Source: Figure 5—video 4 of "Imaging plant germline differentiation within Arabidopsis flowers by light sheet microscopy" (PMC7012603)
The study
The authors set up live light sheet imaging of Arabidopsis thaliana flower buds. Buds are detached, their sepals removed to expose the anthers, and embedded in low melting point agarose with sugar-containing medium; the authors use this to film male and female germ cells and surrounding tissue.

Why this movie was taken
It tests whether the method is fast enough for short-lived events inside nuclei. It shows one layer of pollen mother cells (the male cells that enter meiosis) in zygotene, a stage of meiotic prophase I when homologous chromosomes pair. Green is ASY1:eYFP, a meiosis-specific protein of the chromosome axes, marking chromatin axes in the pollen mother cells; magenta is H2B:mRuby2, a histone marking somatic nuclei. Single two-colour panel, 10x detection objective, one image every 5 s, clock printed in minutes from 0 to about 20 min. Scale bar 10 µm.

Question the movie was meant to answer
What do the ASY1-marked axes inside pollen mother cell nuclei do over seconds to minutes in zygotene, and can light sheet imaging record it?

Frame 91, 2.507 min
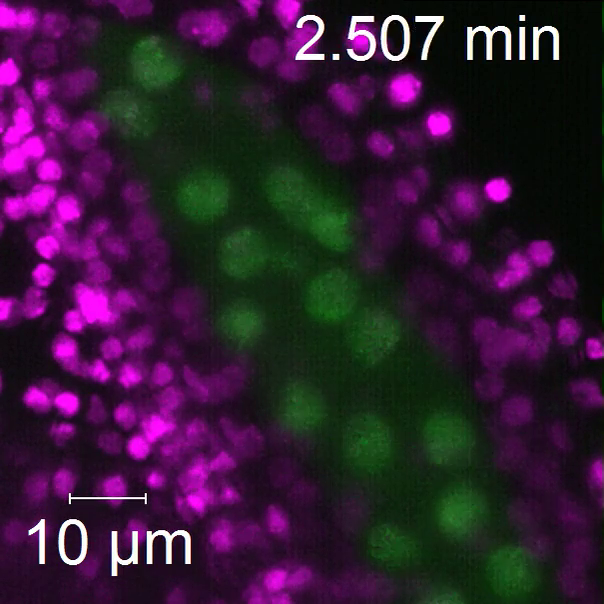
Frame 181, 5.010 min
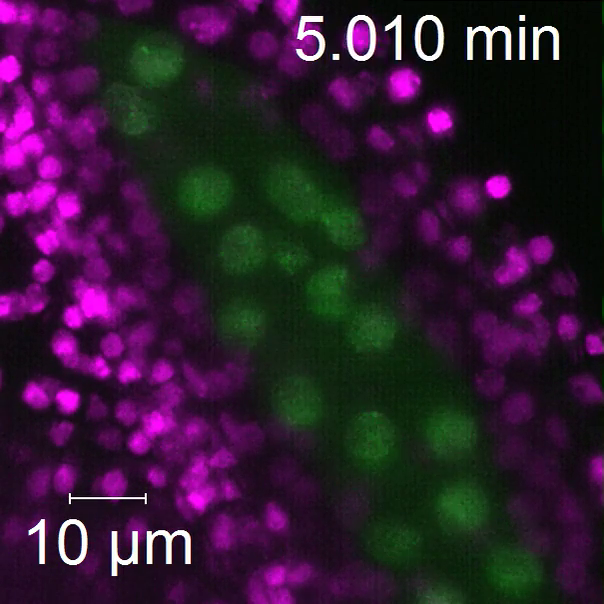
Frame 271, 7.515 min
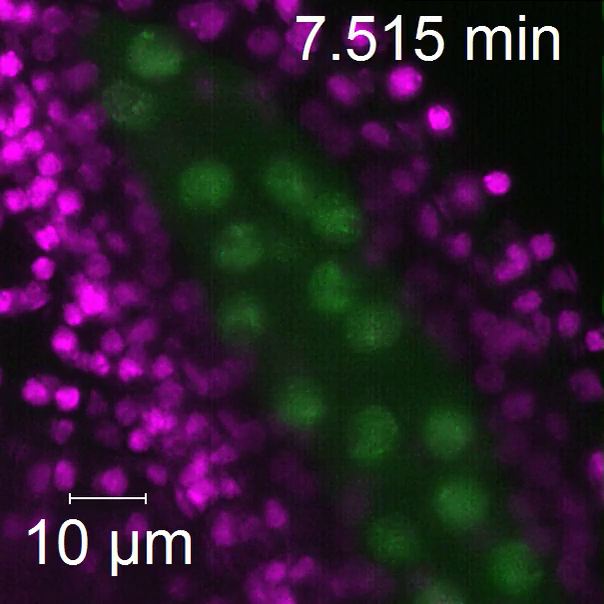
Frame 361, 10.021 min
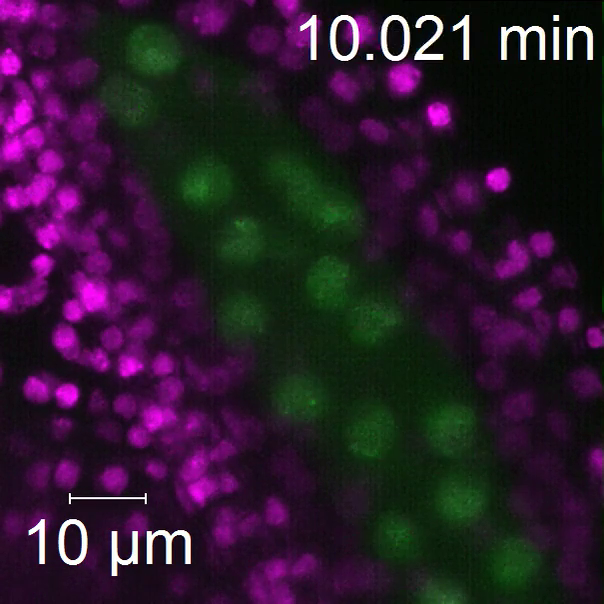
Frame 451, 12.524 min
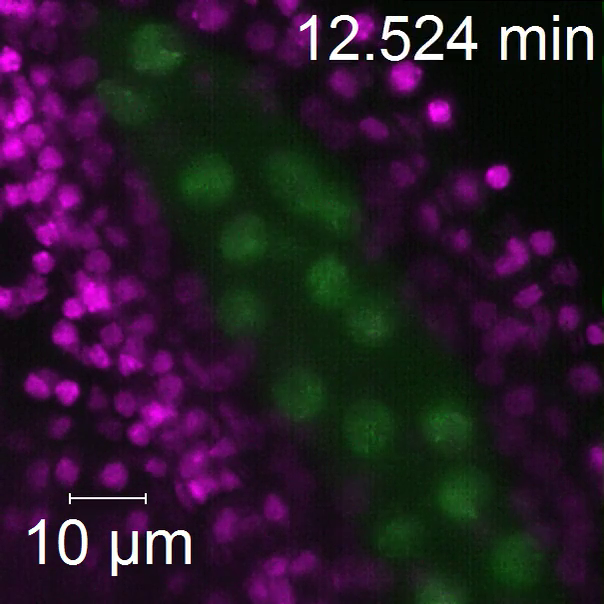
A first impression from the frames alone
A bright ASY1 focus sits on the notch margin and leaves it each time the notch closes. Seen: the ASY1-poor notch is open from about 1 to 5.7 min, 11 to 14 min and 17.3 to 19.7 min. A bright focus or streak lies on its margin each time, and the focus moves inward as the notch fills or starts to fill (about 5.7-6.3, 14-14.5 and after 19.7 min). The notes describe each event but not the three-fold association. Established: in Arabidopsis, telomeres cluster at the nucleolus in early meiosis and the NOR-bearing chromosomes attach to it. Inference: if the notch is the nucleolus, the focus could be a nucleolus-associated chromosome cluster, with docking and release accompanying the chromatin excursions. Alternatively, one rotating chromatin mass could carry both the focus and the notch edge.

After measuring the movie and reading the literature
Bright axis spot roams along a chromatin gap
In one plant meiotic nucleus a bright spot of chromosome-axis protein often lies near the edge of a changing ASY1-poor gap, but it also crosses the gap and moves inward while the gap stays open, so leaving the edge at each closure is not established.

The claim needs tests that this movie cannot supply: 3D imaging and nucleolar, telomere or NOR markers. Docking and release is therefore untested; what follows is one nucleus in one movie.

During zygotene, homologous chromosomes are stirred by forces acting through the nuclear envelope. The source paper reports moving ASY1 axes. Does a bright focus in the uppermost meiocyte sit on the margin of an ASY1-poor gap and leave each time it closes?

The structures are real. After drift correction a dark sector recurs on the side facing the anther wall, with less H2B when open, though that trend barely beats its null. A bright focus is visible through long stretches. It lies nearer the margin than other peaks (0.94 versus 1.86 um) and than in time-shifted data (1.23 um). But only 20% of 199 open frames place it within 0.7 um, a rotation null was not beaten, and the association appears in 2 of 7 testable nuclei.

The three-fold rule was mistimed: the gap is open 83% of the time, and one opening and a reopening were missed. Over four closures the focus clearly moves inward at two, fades while its tracked radius falls at one, and moves outward at one. Over four openings it moves outward at three and inward at one. That pattern leans towards the reader's idea. Against it, the focus also moves inward with the gap open (9.4-10.4 min), frame-by-frame changes in gap area and radius are uncorrelated (rho 0.06, inside the null), and the focus sweeps across the sector about three times.

Kymographs suggest that the focus is often near a moving edge of chromatin. Far-side chromatin turned with it at 3.5-5.3 and 7.4-8.3 min, where the focus overlaps the measured sector; 8.9-9.6 min was inconclusive; at 14-16 and 16.4-17.6 min the far side stayed still. Optical flow agreed with rotation but is probably driven by the gap edge. Neither a purely rigid rotation nor docking covers all of this.

Defocus is unlikely as sole cause: somatic sharpness does not follow gap depth, and 1 of 11 other nuclei covaries. A thin section still cannot separate closure from chromatin passing over the gap.

The nearest paper opened, PMC11252379, documents rapid movements, peripheral nucleoli and chromosome-end anchoring on the nucleolus side in Arabidopsis. The speed here, about 0.2 um/s at the 95th percentile, fits. What is left is a description of one nucleus. I take it as an instance of known prophase movement, of modest interest.

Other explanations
1. Docking and release of a telomere or NOR cluster at the nucleolus (about 12%). For: the sector is poor in ASY1 and apparently in H2B; zygotene nucleoli are peripheral; outward at 3 of 4 openings, inward at 2 to 3 of 4 closures. Against: no frame-wide coupling (rho 0.06), inward motion with the gap open, about three crossings of the sector. Untested: no nucleolar, telomere or NOR marker, so the gap being the nucleolus is unproven.
2. One rigidly rotating chromatin mass as the whole account (about 12%). For: co-movement at 3.5-5.3 and 7.4-8.3 min; optical-flow rotation agrees with focus motion (0.64 per step; 0.89 over 30 s, above its null of 0.73), though gap edges probably drive that. Against: independent focus motion at 14-16 and 16.4-17.6 min. Published 3D work found no detectable nuclear rotation, but it used envelope markers.
3. Out-of-plane motion or focus artefact as sole cause (about 12%). For: few-layer imaging; foci brighten and fade. Against: smooth drift, somatic sharpness unrelated to gap depth (-0.04), and 1 of 11 other nuclei covaries above its null. It is not excluded for any closure.
4. ASY1 aggregate outside chromatin or other (about 4%): not excluded; the source places cytoplasmic aggregates later, by diplotene.

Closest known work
Nearest, opened by keyword: PMC11252379. Same: fast movements in Arabidopsis zygotene/pachytene meiocytes, up to 500 nm/s and SUN-dependent; chromosome ends anchored in SUN-rich envelope regions that cover the nucleolus side; peripheral nucleolus. Differs: centromeres rather than ASY1 axes are tracked; no focus-gap relation was found in the passages read; no nuclear rotation detected. What is left as new: a description, in one nucleus, of an ASY1 focus near a changing ASY1-poor sector.
PMC6559805 (opened by keyword). Same: nucleolus moves to the nuclear periphery in prophase. Differs: REC8 reporter, slower imaging.
PMC4093829 (opened by keyword) cites Sheehan and Pawlowski 2009 for rapid movements, including telomeric segments, and nuclear rotations in live maize meiocytes; the 2009 paper was not opened.
PMC4263375 (abstract only): mouse telomere movement and subsequent nuclear rotation.
PMC2991264 (abstract only): worm SUN-1 aggregate movement correlates with chromatin polarization.

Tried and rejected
Drift, repeated frames and focus change as sole cause. Rigid-rotation null not beaten (p=0.345); the focus uses both margins, so this null is weak, but it does not support the claim. Whole-nucleus optical flow matched focus motion above its null (0.89 versus 0.73 over 30 s); not relied on because the gap edge probably dominates it. Gap depth against focus contrast or distance: nothing. Association in other nuclei: absent in 5 of 6 testable neighbours. A check ran out of memory, a check returned nothing, and the strip in a check showed the wrong nucleus. No tool calls were left for further tests at this check.

